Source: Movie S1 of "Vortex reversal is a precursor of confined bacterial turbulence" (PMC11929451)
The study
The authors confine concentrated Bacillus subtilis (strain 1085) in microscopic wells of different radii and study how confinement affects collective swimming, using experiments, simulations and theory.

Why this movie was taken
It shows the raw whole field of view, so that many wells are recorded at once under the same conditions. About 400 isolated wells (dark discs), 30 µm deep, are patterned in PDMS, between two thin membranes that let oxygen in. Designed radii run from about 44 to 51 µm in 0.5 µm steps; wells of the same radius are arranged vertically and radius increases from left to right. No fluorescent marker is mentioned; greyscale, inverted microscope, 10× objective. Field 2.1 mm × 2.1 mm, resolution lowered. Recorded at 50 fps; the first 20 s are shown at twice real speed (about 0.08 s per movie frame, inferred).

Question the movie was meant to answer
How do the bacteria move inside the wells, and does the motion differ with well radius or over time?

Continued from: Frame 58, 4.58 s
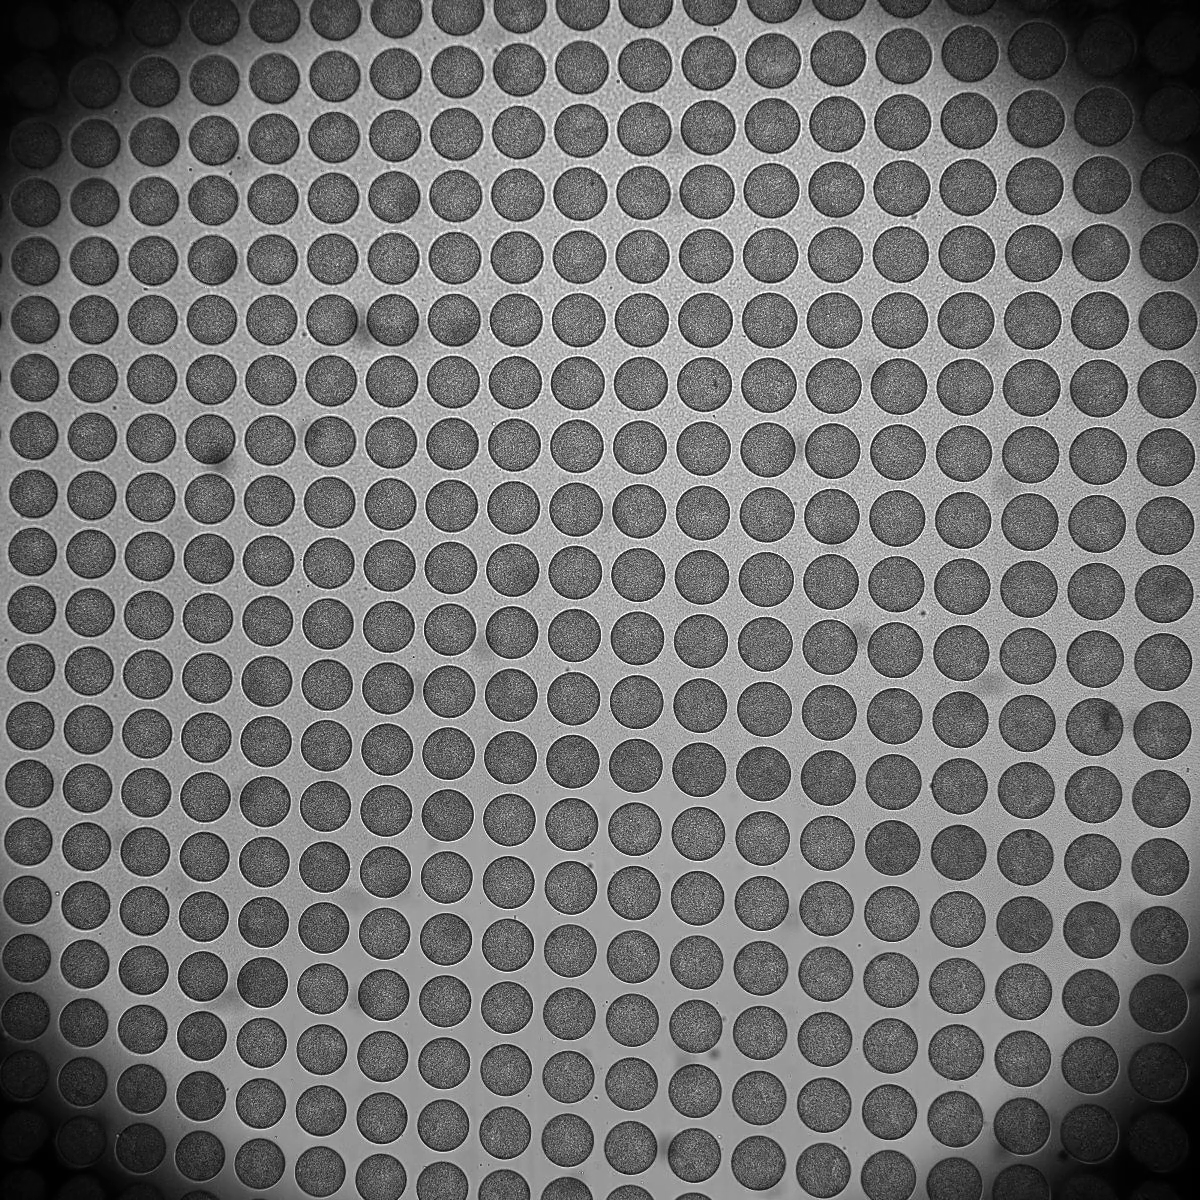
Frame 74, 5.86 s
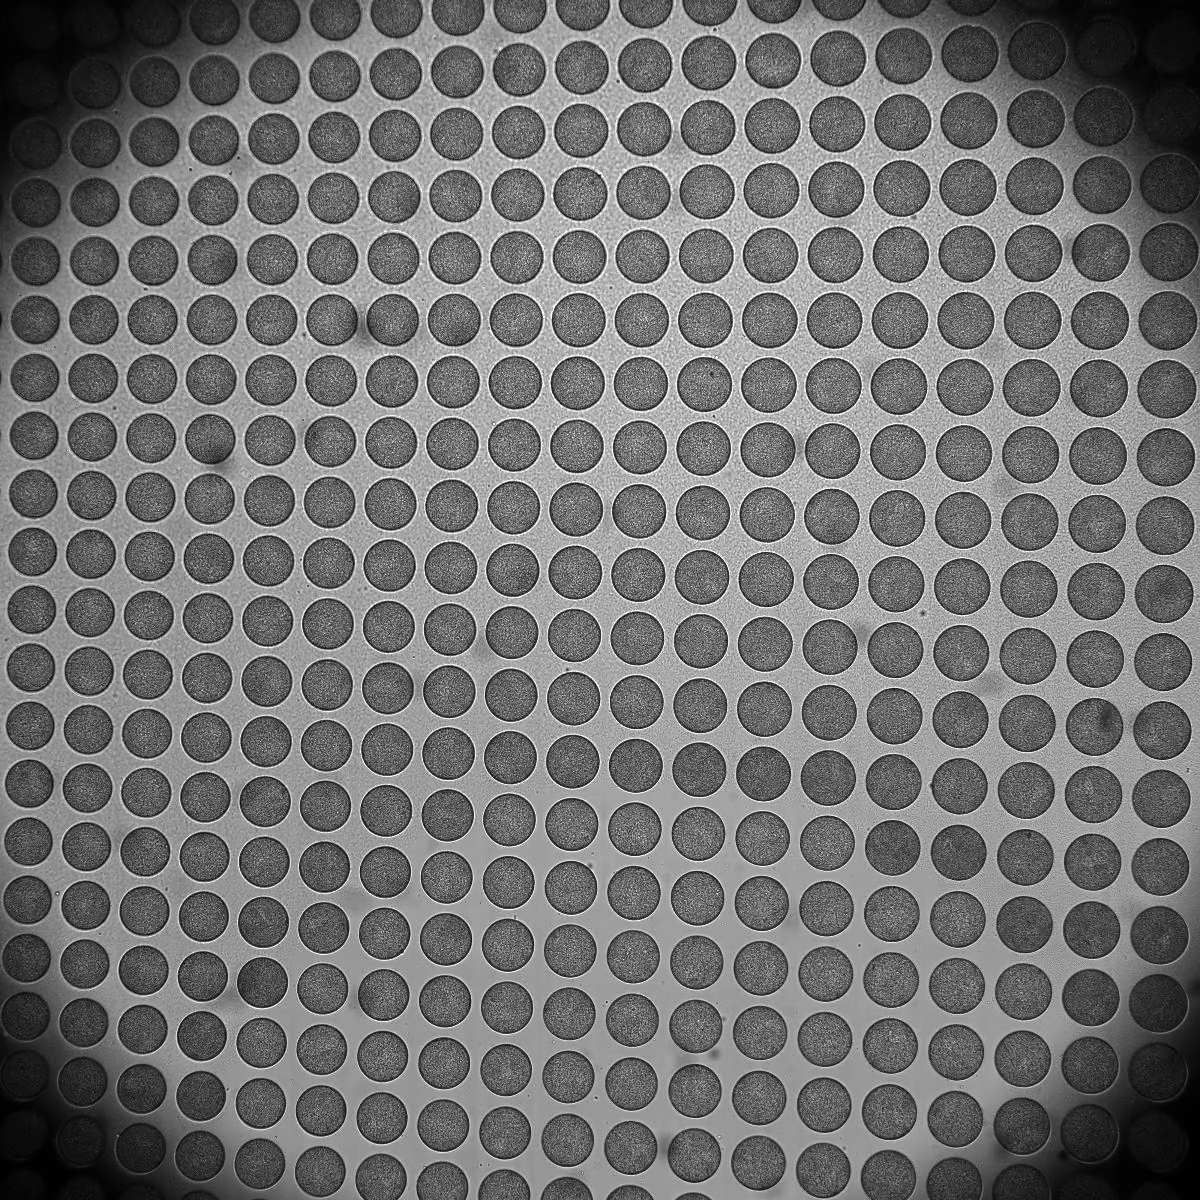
The swimmers in the mid-sized well sweep the speck farther around. It travels about 19 µm counterclockwise in 1.3 s, about 15 µm/s, along an arc 19–22 µm from the centre, which would give one turn in about 8 s. The grain around it still circulates counterclockwise, but on average more weakly than in the previous interval, so debris and cells now move at comparable speeds. An arc of nearly constant radius fits a roughly centred vortex spanning the well.

Across the array, about six wells in ten turn clockwise and the rest counterclockwise, so this well's sense is its own. Sign changes remain more frequent in the largest wells, about 16 of 75 against 7 of 75 in the smallest, which supports weaker ordering at larger radius.

Cell density stays even in wells of every radius, as expected when circulation exchanges cells without concentrating them.

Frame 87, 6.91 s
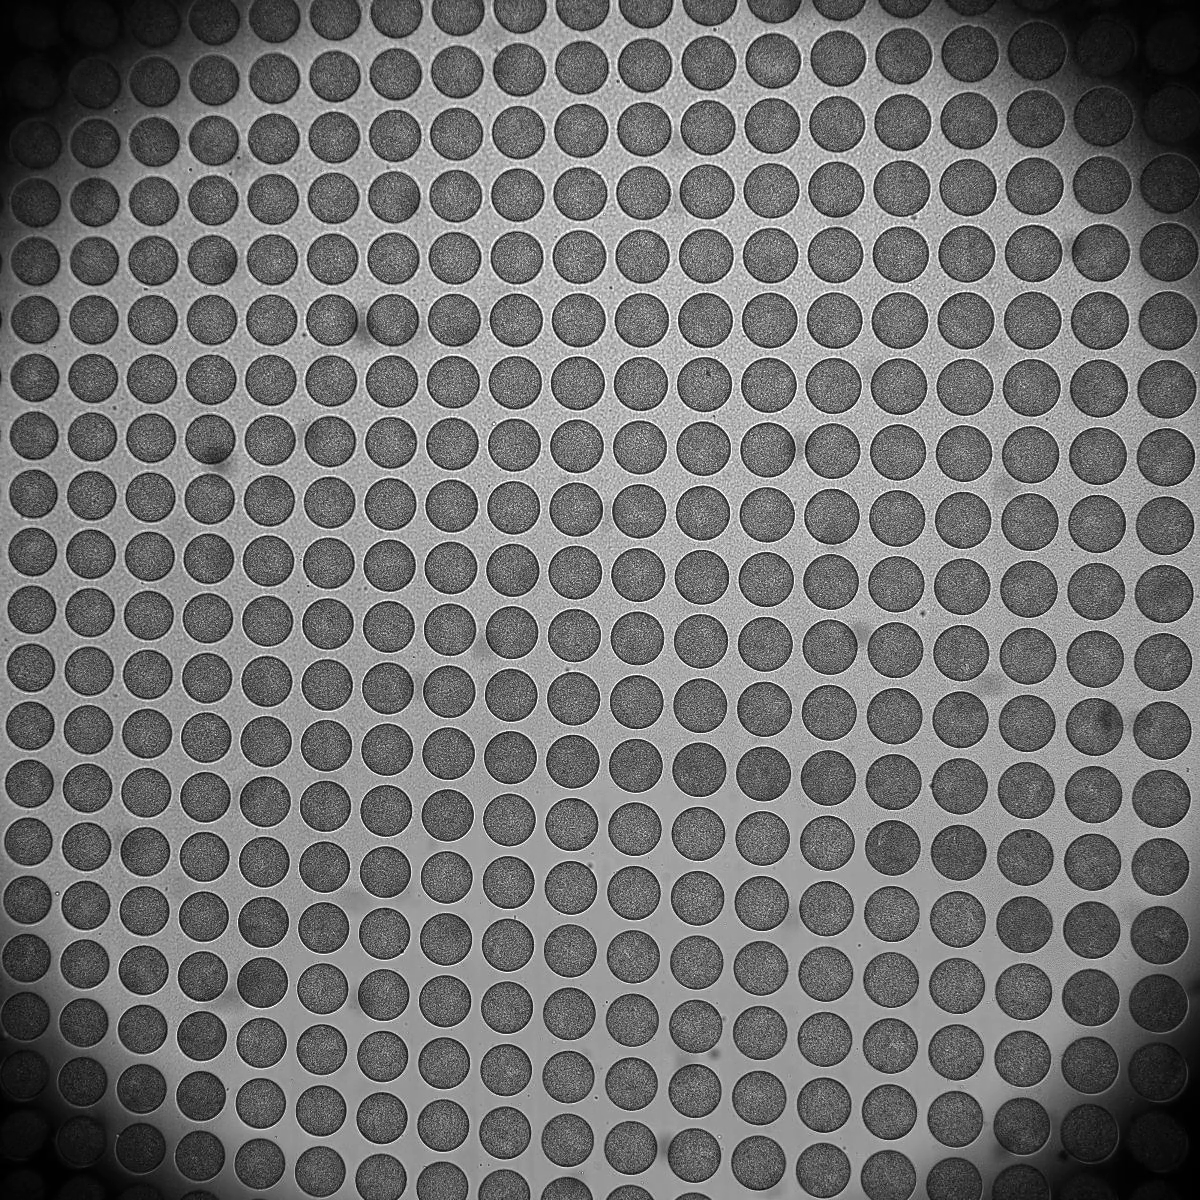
The counterclockwise vortex in the mid-sized well is losing strength. The speck advances only about 7 µm in this second, at less than half its previous speed, while the net circulation of the grain around it falls to about 3 µm/s. Both the particle and the cells slow, so contact with a membrane is not needed to explain it. Local swimming has not dropped as much as net rotation, so the cells probably still swim, but fewer of them share one circular direction.

The loss is uneven. Cells on one side of the well still stream counterclockwise, while those on the opposite side contribute little net motion. A vortex that is shifting off-centre would do this, and it would leave room for a second swirl to grow beside it.

About nine wells in ten across the array keep their sense, so this weakening is a local event and not a general slowdown such as oxygen loss would cause.

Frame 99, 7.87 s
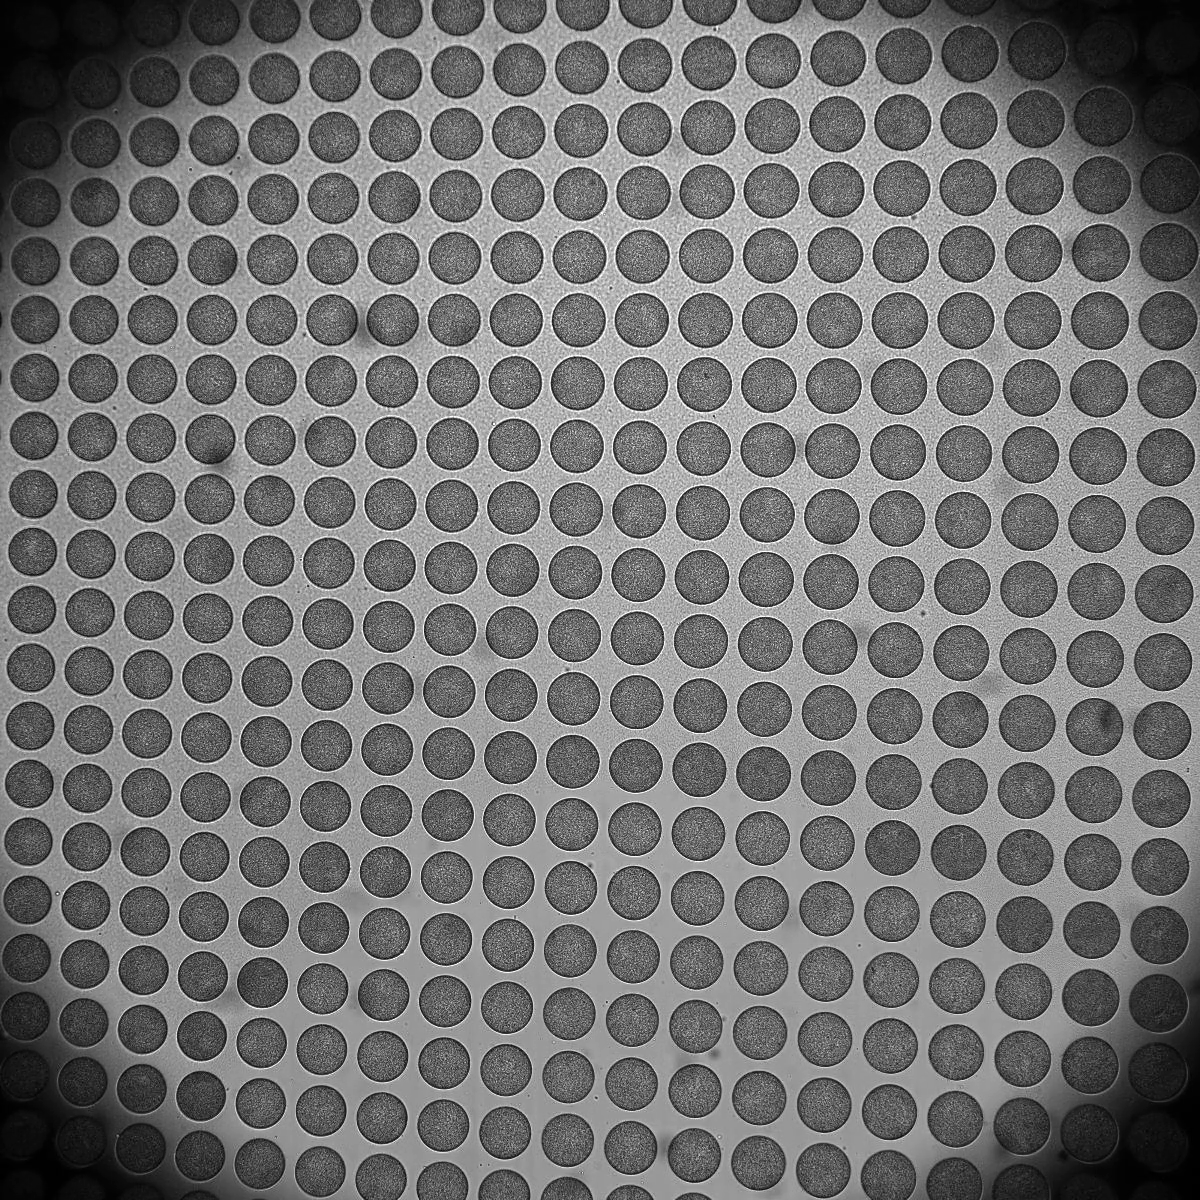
The single vortex in the mid-sized well is breaking up. Net rotation falls to nearly zero, but the bacteria keep moving locally at about 10 µm/s: one half of the well still streams counterclockwise while the opposite half has begun to stream clockwise. Two swirls of opposite sense probably now sit side by side, with a stream between them crossing the middle.

The speck supports this. It moves about 5–6 µm, almost entirely toward the centre by the end, rather than around the well. Debris caught in a stream between two counter-rotating swirls would be carried across the well in this way. Cells need not turn around individually for this; swimmers that drift out of one swirl can align with neighbours travelling the other way.

The other wells mostly hold their sense, especially the smallest, where only about 1 in 75 differs from the previous second. Density stays even throughout.

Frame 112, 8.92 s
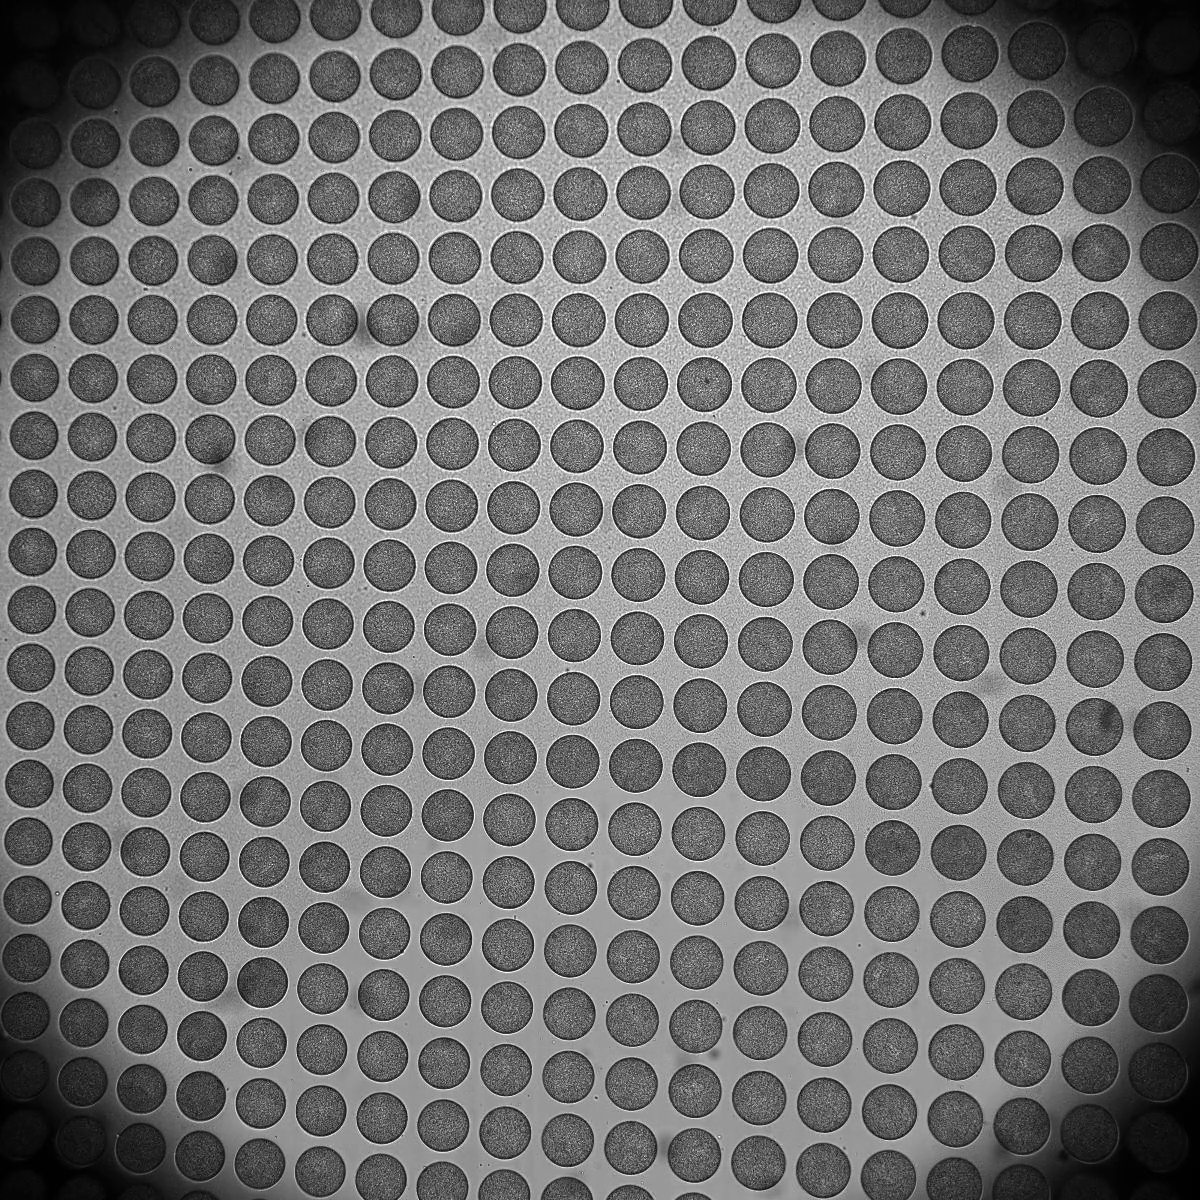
The bacteria in the mid-sized well pass from net counterclockwise to weak net clockwise circulation, at about 8 s. The two halves still oppose each other, one clockwise and the other counterclockwise, with the clockwise half now stronger. Between them, cells in the core stream at several micrometres per second in the direction the speck takes. The speck moves steadily inward by about 9 µm, nearly straight, ending about 8 µm from the centre.

This identifies the inward drift as probably a stream between paired swirls. The tea-leaf effect, in which inertia gathers particles in the middle of a stirred cup, cannot act at this size and speed because viscosity overwhelms inertia. Intermittent sticking is also less likely, because the cells' own motion changes with the particle's.

The change therefore takes the form of one swirl growing at the expense of the other, without a moment when all cells stop. Density stays even at every radius.

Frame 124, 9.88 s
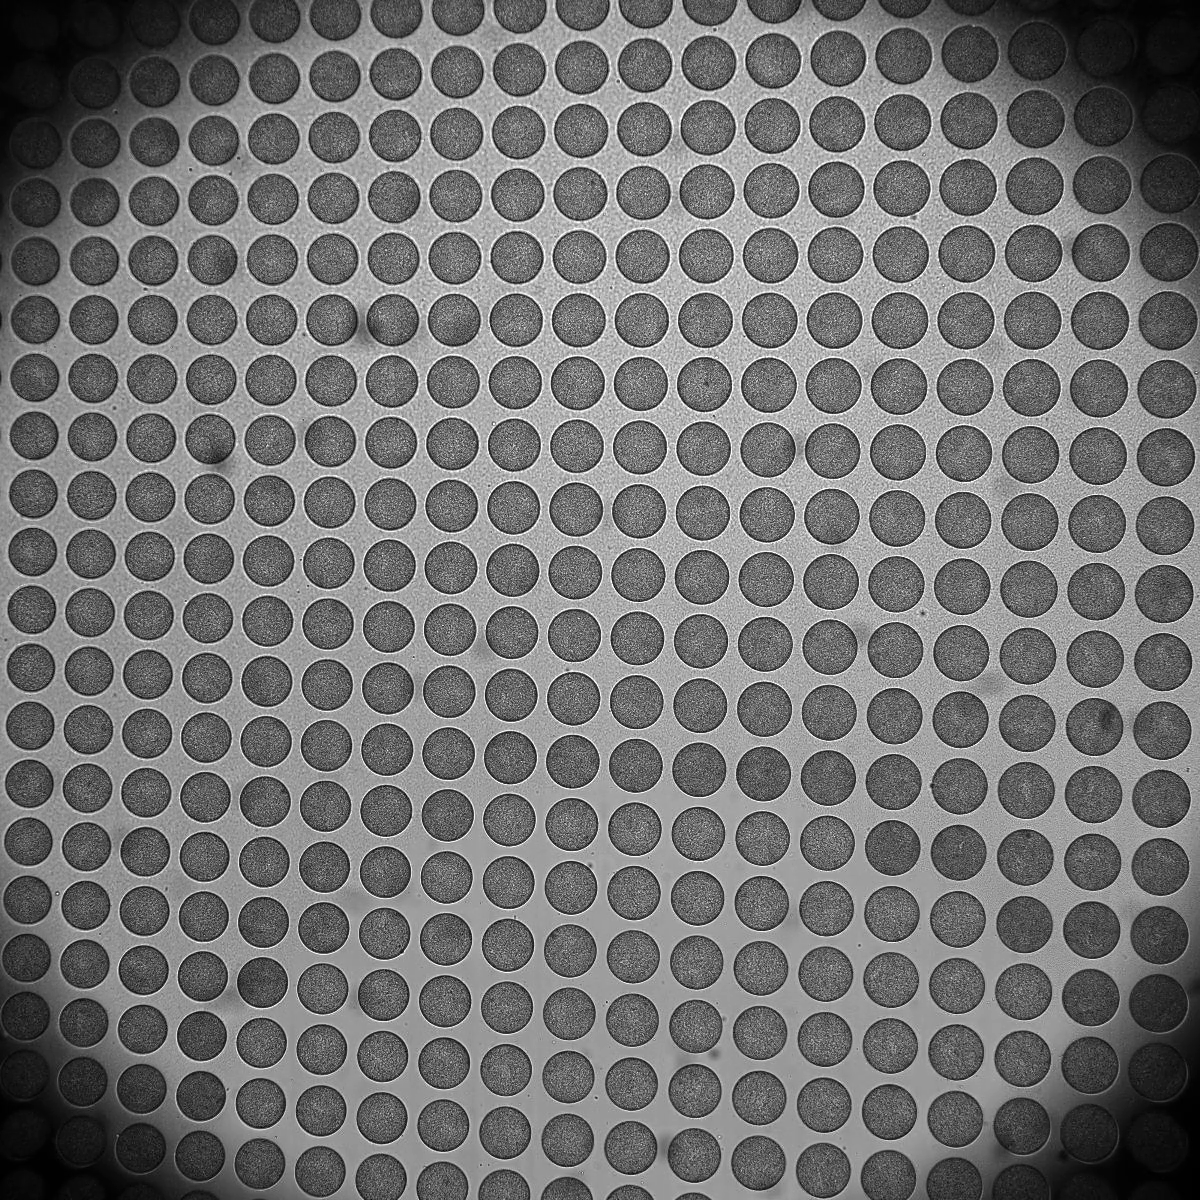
The paired swirls in the mid-sized well probably persist, with the clockwise one ahead. Cells in one half stream clockwise at about 7 µm/s, while the opposite half still moves weakly counterclockwise, so net rotation is slightly clockwise. The speck drifts another 5–6 µm inward and ends about 4 µm from the well centre, slower than before but not still.

Swimming has not stopped: local speed is much as it was during the steady vortex. What is missing is a common circular direction. Two opposed swirls can hold each other off for a few seconds, because each steers the cells at their shared edge along the stream between them.

Across the array, about one well in ten differs in net sense from the previous second, more often in the largest wells than in the smallest. Cells still fill wells of every radius evenly, so these changes involve orientation, not density.

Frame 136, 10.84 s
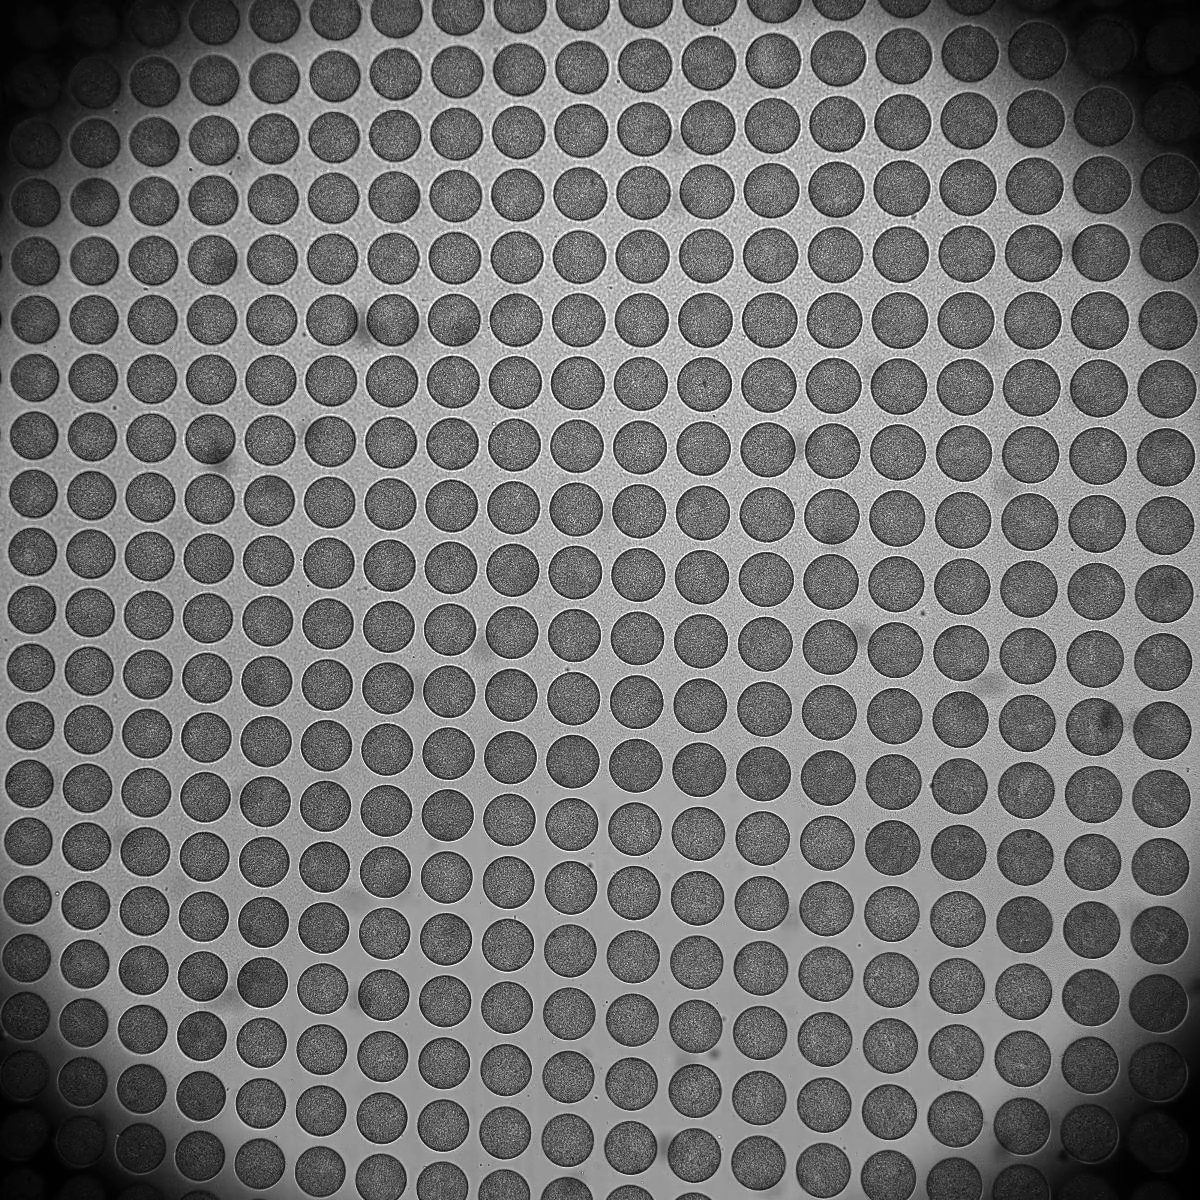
The clockwise swirl in the mid-sized well holds most of the well's net rotation, which is now weakly but steadily clockwise. Cells in one half stream clockwise at up to about 9 µm/s, while the other half is nearly balanced. The speck, 2–4 µm from the centre, moves only about 3 µm. It sits where opposing pushes nearly cancel, so its stillness reflects position and not a halt in swimming.

The speck alone would suggest the quiet core of a centred vortex, but the cells show otherwise: circulation remains lopsided, and the opposite half has not yet joined it. Typical bacterial swirls change over about a second [PMC6203773], so a lopsided state lasting about 2–3 s suggests that the wall slows the exchange between the two senses.

Elsewhere, most wells keep their sense, and the smallest wells again turn about twice as coherently as the largest. Density stays even.

